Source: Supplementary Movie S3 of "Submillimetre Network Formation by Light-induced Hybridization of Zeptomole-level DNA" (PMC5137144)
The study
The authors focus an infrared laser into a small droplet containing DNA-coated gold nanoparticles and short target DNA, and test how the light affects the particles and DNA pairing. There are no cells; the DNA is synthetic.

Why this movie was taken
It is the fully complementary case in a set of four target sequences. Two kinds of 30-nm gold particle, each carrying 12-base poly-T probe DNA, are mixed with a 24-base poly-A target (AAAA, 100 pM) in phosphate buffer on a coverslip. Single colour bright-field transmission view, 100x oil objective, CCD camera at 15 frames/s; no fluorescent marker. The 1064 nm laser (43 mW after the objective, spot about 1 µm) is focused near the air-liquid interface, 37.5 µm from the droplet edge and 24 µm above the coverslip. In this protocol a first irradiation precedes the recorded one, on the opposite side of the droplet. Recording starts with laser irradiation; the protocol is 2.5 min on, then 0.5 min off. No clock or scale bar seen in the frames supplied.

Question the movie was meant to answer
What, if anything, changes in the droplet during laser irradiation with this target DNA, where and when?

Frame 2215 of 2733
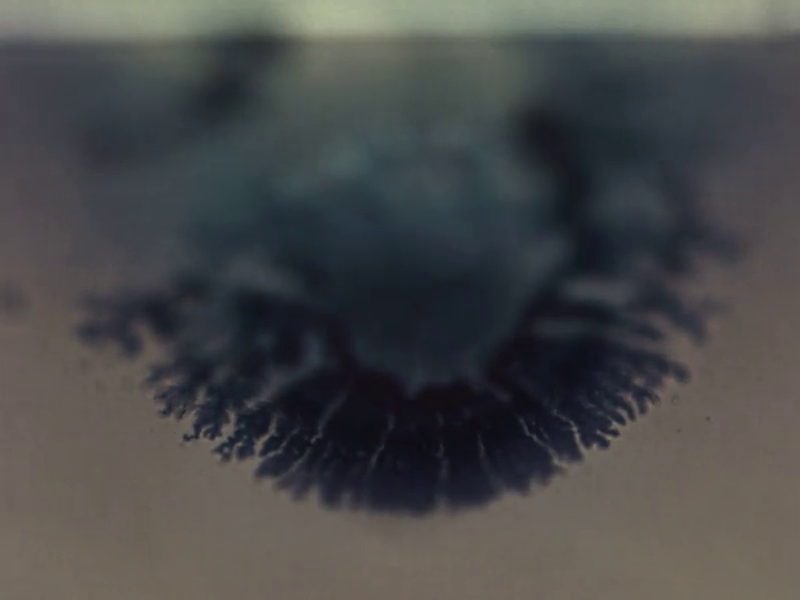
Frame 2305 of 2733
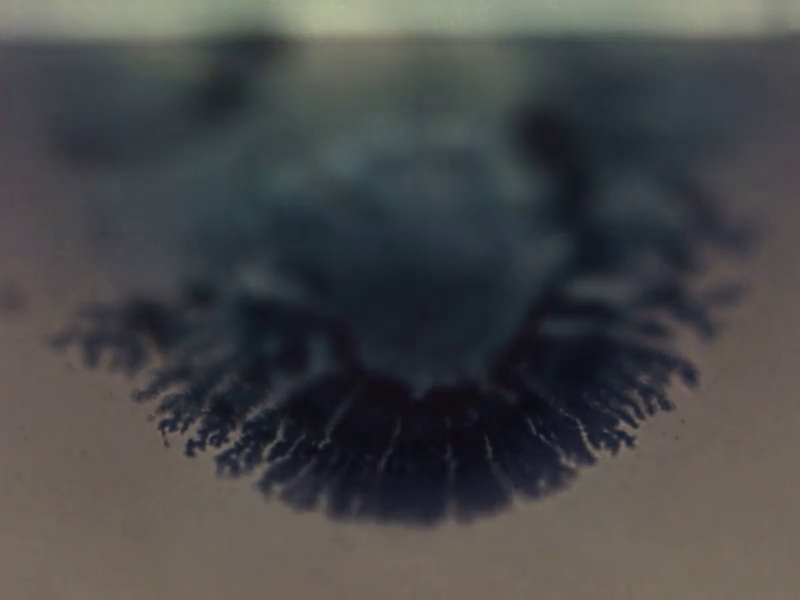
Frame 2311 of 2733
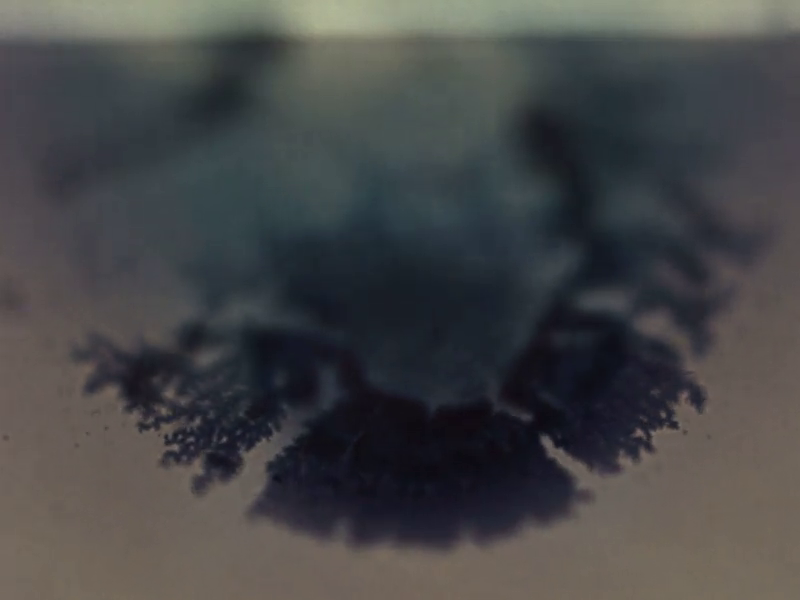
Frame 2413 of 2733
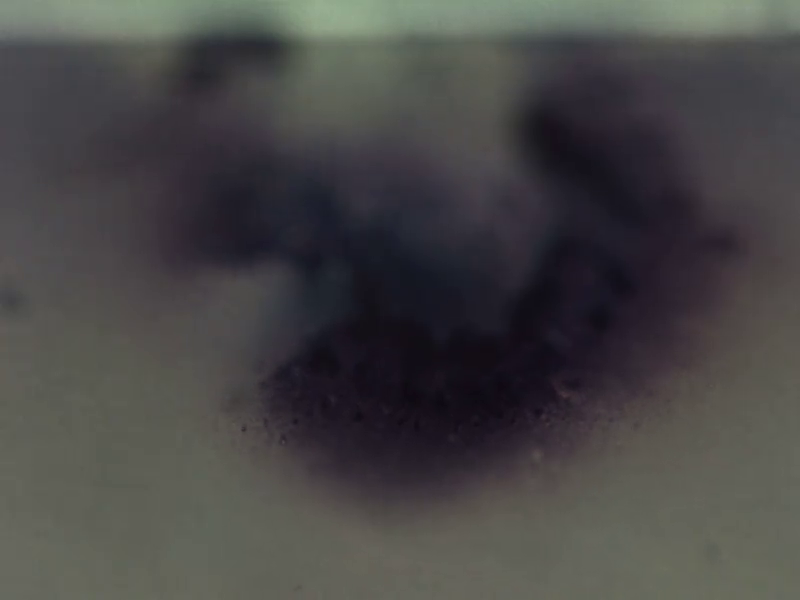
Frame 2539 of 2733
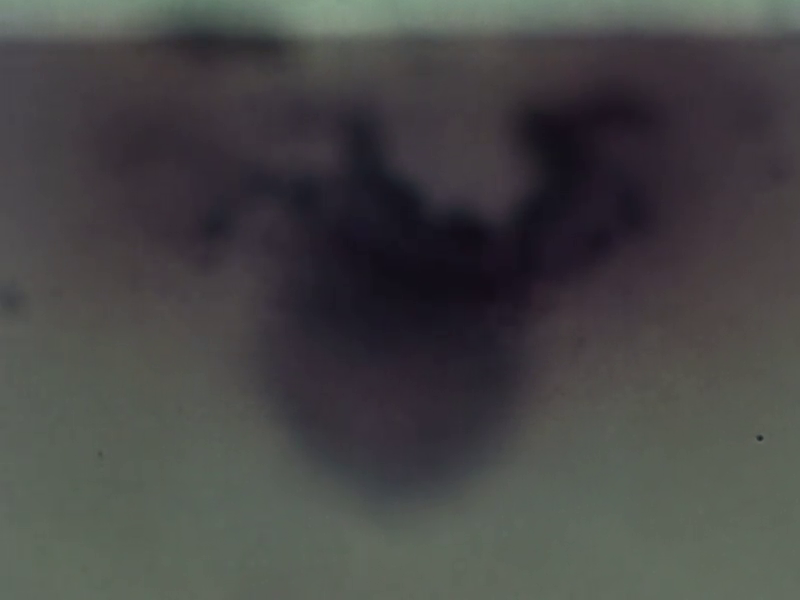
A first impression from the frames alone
Many narrow clefts close at once and the opening is transferred into two large gaps. Seen: within about 0.4 s the radial clefts of the central lobes vanish, the lobes become one block displaced away from the focus, and wide gaps open at the two junctions with the flanks. Simple outward motion of a ring of wedges should open all clefts, so their closure is unexpected. Inference: the assembly behaves like a cohesive sheet or raft under stress, with lobes that attract or are pressed together once the driving flow stops, and strain concentrated at two weak joints. This gives a mechanical readout of the force the light imposed. The vanishing arch on the core suggests a bubble or surface bulge could be part of the load.

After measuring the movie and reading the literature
Cracks in a gold-particle fan snap shut
In one movie, a fan of DNA-coated gold particles grown around a laser spot suddenly jumps away from the spot; most of its central cracks close and wide gaps open at its two sides, probably because the laser has just been switched off.

Two tests that would settle the cause cannot be run here: there is no shutter signal, and only every fifth frame is available. What follows separates what is seen from what is inferred.

Seen, in one movie (S3). The laser grows a dark fan of DNA-coated gold particles cut by narrow radial clefts. The fan barely changes for seconds, then between kept frames 2306 and 2311 (within 0.33 s) changes more than at any other moment. The droplet edge and a fixed speck stay put. In the central sector, clefts drop from 4.8 to 0.6 per arc; a second method gives 91 to 10 per 1000 pixels after stable values for 25 frames. The central block moves 23 px away from the focus and shortens sideways by 6-10 px, about the 7 px of cleft lost. Wide gaps open on both sides.

Loss of focus does not explain the centre: blur strong enough to erase these clefts would smear block edges that stay sharper. For the flanks it is not excluded, since the loss over the whole fan is what mild blur would give.

The idea that the opening is transferred fails. The gaps gain 19 px at once and 27 px by frame 2316, against about 7 px of cleft closed. Most of the gap comes from the block sliding past its flanks.

Other movies agree only in part. A sudden step occurs at almost the same frame in 3 of 3 fans (S3, S4, S5) and not in S6, which has none. Clefts are lost abruptly in S3 and S4, though focus could explain S4; in S5 the loss is gradual and the central change is within or close to earlier scatter. Lobes move outward in S3 and S4, inward in S5. Two side gaps appear only in S3.

Inferred. The common timing, about 154 s against a nominal 150 s, points to the laser going off. Heat-driven flow and radiation pressure may have held a cohesive film displaced, and it recoiled. A change of surface shape or tilt may share the work. No force can be derived.

The paper does not report it: Fig. 3a ends at 150 s with the fan intact, and the text covers growth. Block detachment on stress release is known in bead rafts (PMC11799874). What remains new is one light-grown fan doing so on unloading. The event is real and unreported, but modest.

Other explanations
1. Focus, height or tilt change hides the clefts. For: whole-fan loss in S3 and S4 matches sigma about 2-3 px blur, S4 slit loss matches 3-5 px; dark area and optical density rise; radial stretch +4.6%. Against, for the S3 centre: needs sigma 4-5 px, block edges too sharp, lobes converge. As sole cause in the S3 centre 15%; as a contributor likely.

2. Flattening or recoil of a laser-deformed surface or a bubble as main load, about 25%. It overlaps with the main reading. For: arch vanishes in the same step in S3 and a similar bright structure in S4. Against: S5 shows a step without an obvious arch; no bubble demonstrated; order unresolved.

3. Stage movement, splice or display change, <2%: edge and specks fixed.

4. Cohesion specific to fully matching DNA, about 15%: S4 (half match) shows a related sudden change. One movie per target cannot settle it.

5. Spontaneous fracture unrelated to the laser, about 5%: near-coincident frames in three movies argue against it.

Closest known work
NEAREST OPENED: PMC11799874 (passages): compressed glass-bead rafts on water relax when an orifice opens, blocks detach, raft cohesion and force chains discussed. Same: cohesive interfacial raft, release of stress, block detachment. Differs: mechanical door, 0.1-mm beads, no light, no DNA. Left as new: only that a light-grown nanoparticle fan shows this on unloading, with central clefts closing, in one movie.

PMC13624651 (opened, passages): laser-heated droplet capped by a jammed particle layer; flow and surface shape during irradiation. Differs: 8 W CO2 laser, 45-um particles; no match for my laser-off, crack or relaxation search words.

PMC5137144 (source, opened): growth and convection, not the release.

PMC11240255 (abstract only): DNA-coated gold particles, thermal convection, oscillating flow. PMC5054428 (abstract only): laser-driven Marangoni flow moving bubbles.

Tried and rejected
Dense optical flow spread into the background; replaced by patch tracking. Outer-rim edge width did not respond even to added blur; gap-edge width used instead. A row-profile test for S4/S5 picked up lobe edges; replaced by the top-hat area test, which finds the visible S3 clefts. That test withdrew my earlier claim that clefts close abruptly in S5. Broad peaks counted as clefts inflated widths; only peaks under 12 px kept. Gap lengths after 2316 not used because fixed sectors lose the block. Exact transfer of opening rejected. A laser-off frame for S6 could not be found: frame differences stay smooth from 2256 to 2276. Physical lengths not given because scale bars and stated focus-edge distance disagreed by eye.

